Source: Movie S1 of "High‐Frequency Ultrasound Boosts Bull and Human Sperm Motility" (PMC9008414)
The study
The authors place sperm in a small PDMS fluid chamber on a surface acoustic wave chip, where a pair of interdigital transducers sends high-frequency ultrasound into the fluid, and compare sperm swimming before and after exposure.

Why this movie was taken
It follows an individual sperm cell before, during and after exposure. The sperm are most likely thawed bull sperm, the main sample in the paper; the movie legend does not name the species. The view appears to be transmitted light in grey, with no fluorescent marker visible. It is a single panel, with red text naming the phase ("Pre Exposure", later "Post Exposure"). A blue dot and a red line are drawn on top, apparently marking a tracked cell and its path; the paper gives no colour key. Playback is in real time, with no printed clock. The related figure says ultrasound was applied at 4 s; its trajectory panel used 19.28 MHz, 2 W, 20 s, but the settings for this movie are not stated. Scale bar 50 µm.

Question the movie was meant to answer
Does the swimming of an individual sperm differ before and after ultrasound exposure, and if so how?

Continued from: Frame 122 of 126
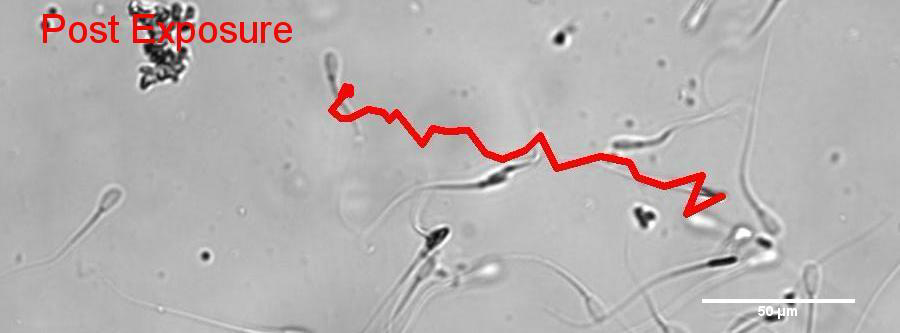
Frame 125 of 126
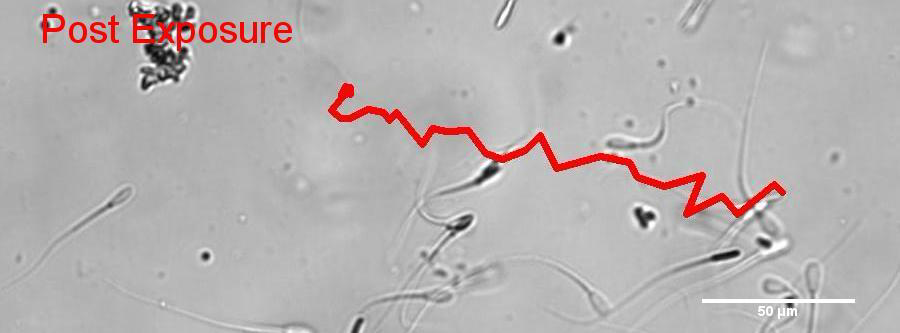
The tracked sperm still propels itself well: it gains about 20 µm in three frames along roughly 27 µm of path, against 40 µm of path for similar progress last time. The large backward swing has not recurred, which weakens the hint of hyperactivation. Its steps are uneven, about 7, 16 and then 4 µm, the last two as it crosses a neighbour's flagellum, so brief contact may have slowed it, although the head is partly hidden there.

A paddle-headed sperm swims out of view almost the opposite way at about 15 µm per frame, again against common flow. A dark-headed cell from the cluster by the particles now advances about 9 µm, so that group no longer merely beats in place. The hooked filament moves with its head base, suggesting a second tail or an adhering sperm, while a paddle-headed neighbour pivots away. The hook-tailed cell still bends repeatedly, creeping about 2 µm.

Since its restart, the tracked cell has averaged about 6 µm per frame against 1–1.6 before exposure; counting the motionless frames after switch-off lowers that to nearly 4. This fits a lasting ultrasound effect on the motor, but one cell without an unexposed control cannot exclude spontaneous recovery or release.

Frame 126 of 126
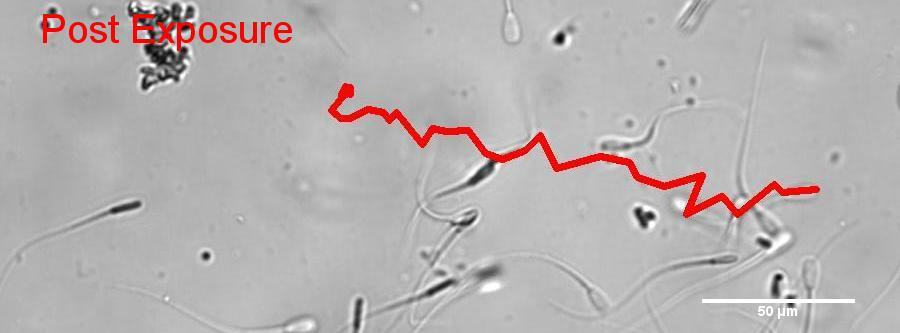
The tracked sperm ends with a strong forward stroke: its tip advances about 11 µm in one frame with almost no sideways swing, after the 4 µm step beside its neighbour's flagellum. This rebound once the head is clear supports brief contact, rather than a failing motor, as the cause of the slowdown. The neighbour stays near the crossing, so towing is unlikely.

Several other heads switch between face-on and edge-on with little travel, including one that holds its tip within a micrometre or two, consistent with partial rolling by active but poorly propelled or tethered cells. The hook-tailed sperm is still beating and creeping: it has covered nearly 30 µm since the tracked cell restarted, about 1 µm per frame.

The tracked cell has covered nearly 160 µm net since its restart, about 6 µm per frame against 1–1.6 before exposure, or just under 4 if the pause after switch-off is counted. For this cell the answer is yes: it still yaws, but travels much farther. Altered ATP supply or calcium signalling could explain that, but neither was measured, and spontaneous recovery after the pause or release from the debris remains possible.

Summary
Each sperm propels itself as dynein motors bend its flagellum. Its travel depends on how well those bends become forward thrust, and on attachment, neighbours and flow. No clock is shown. If the 4 s onset applies here, the label change between frames 42 and 43 implies roughly 10 frames per second, too few to resolve the beat, and an exposure of only about 4 s (frames 43–84).

Before exposure (frames 1–42), the tracked sperm yawed and advanced about 1–1.6 µm per frame, while the fastest neighbour reached 17. Around switch-on, from frames 41–42, weakly propelled cells and the debris clump began drifting together against its heading. During exposure it kept beating and rolling but gained no ground, and slipped back around frames 75–81. The drift ended at switch-off (frames 84–85), and for about 15 frames its flagellum lay nearly straight. At frame 100 a deep bend restarted it, and by frame 126 its recorded path had advanced nearly 160 µm, about 6 µm per frame from the restart. Neighbours ranged from fast swimmers to cells beating in place.

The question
Partly. The recorded swimming differs clearly: slow, yawing progress before, and roughly four- to sixfold faster net travel after the restart, or about threefold over the whole post-exposure phase, with strong yaw remaining. The movie does not show that ultrasound caused this. One cell was followed without an unexposed control, its tail had lain against debris, its flagellum had paused, and opposing flow had stopped. At the path's end in frames 110 and 126 its head is not clearly visible, so late identity rests partly on the tracking. Neighbours show no general boost: the fastest swam about 17 µm per frame before exposure and 16–20 during and after it. A sperm whose tail was folded during exposure afterwards opened it into a hook and crept about 1 µm per frame.

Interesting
Drift during exposure: several cells moved tail-first or sideways together from about frame 41 to 84, starting a frame or two before the label and ending with it. Acoustic streaming is likely (fairly confident). In the paper's other movie, a loose out-of-focus body also starts sliding near switch-on. Slow progress during exposure therefore partly reflects a headwind. Shear flow turns bull sperm upstream (PMC4031982), so flow alone could alter paths. Test with suspended beads and dead sperm at several depths, and with matched flow without ultrasound.

Pause and restart: the tracked flagellum bent at frame 84, lay straight in frames 85–99, then beat vigorously. A change in ATP or calcium could stop and restart the motor, but so could restraint at the debris or a spontaneous pause (low confidence). Test with calcium and ATP reporters, high-speed imaging of many isolated cells, and sham exposure.

Two flagella at one head region: the pair was already joined before exposure (frames 24–40), so ultrasound did not create it. Separate tail bases in frame 84 and two heads side by side around frame 115 make two adhering sperm much likelier than a double-tailed cell (fairly confident). Bull sperm stick head-to-head in culture, and such sperm were more viable and motile than single ones (PMC7463926), so sticking need not mean damage. Test with DNA and membrane stains, comparing fresh and thawed samples with and without ultrasound.

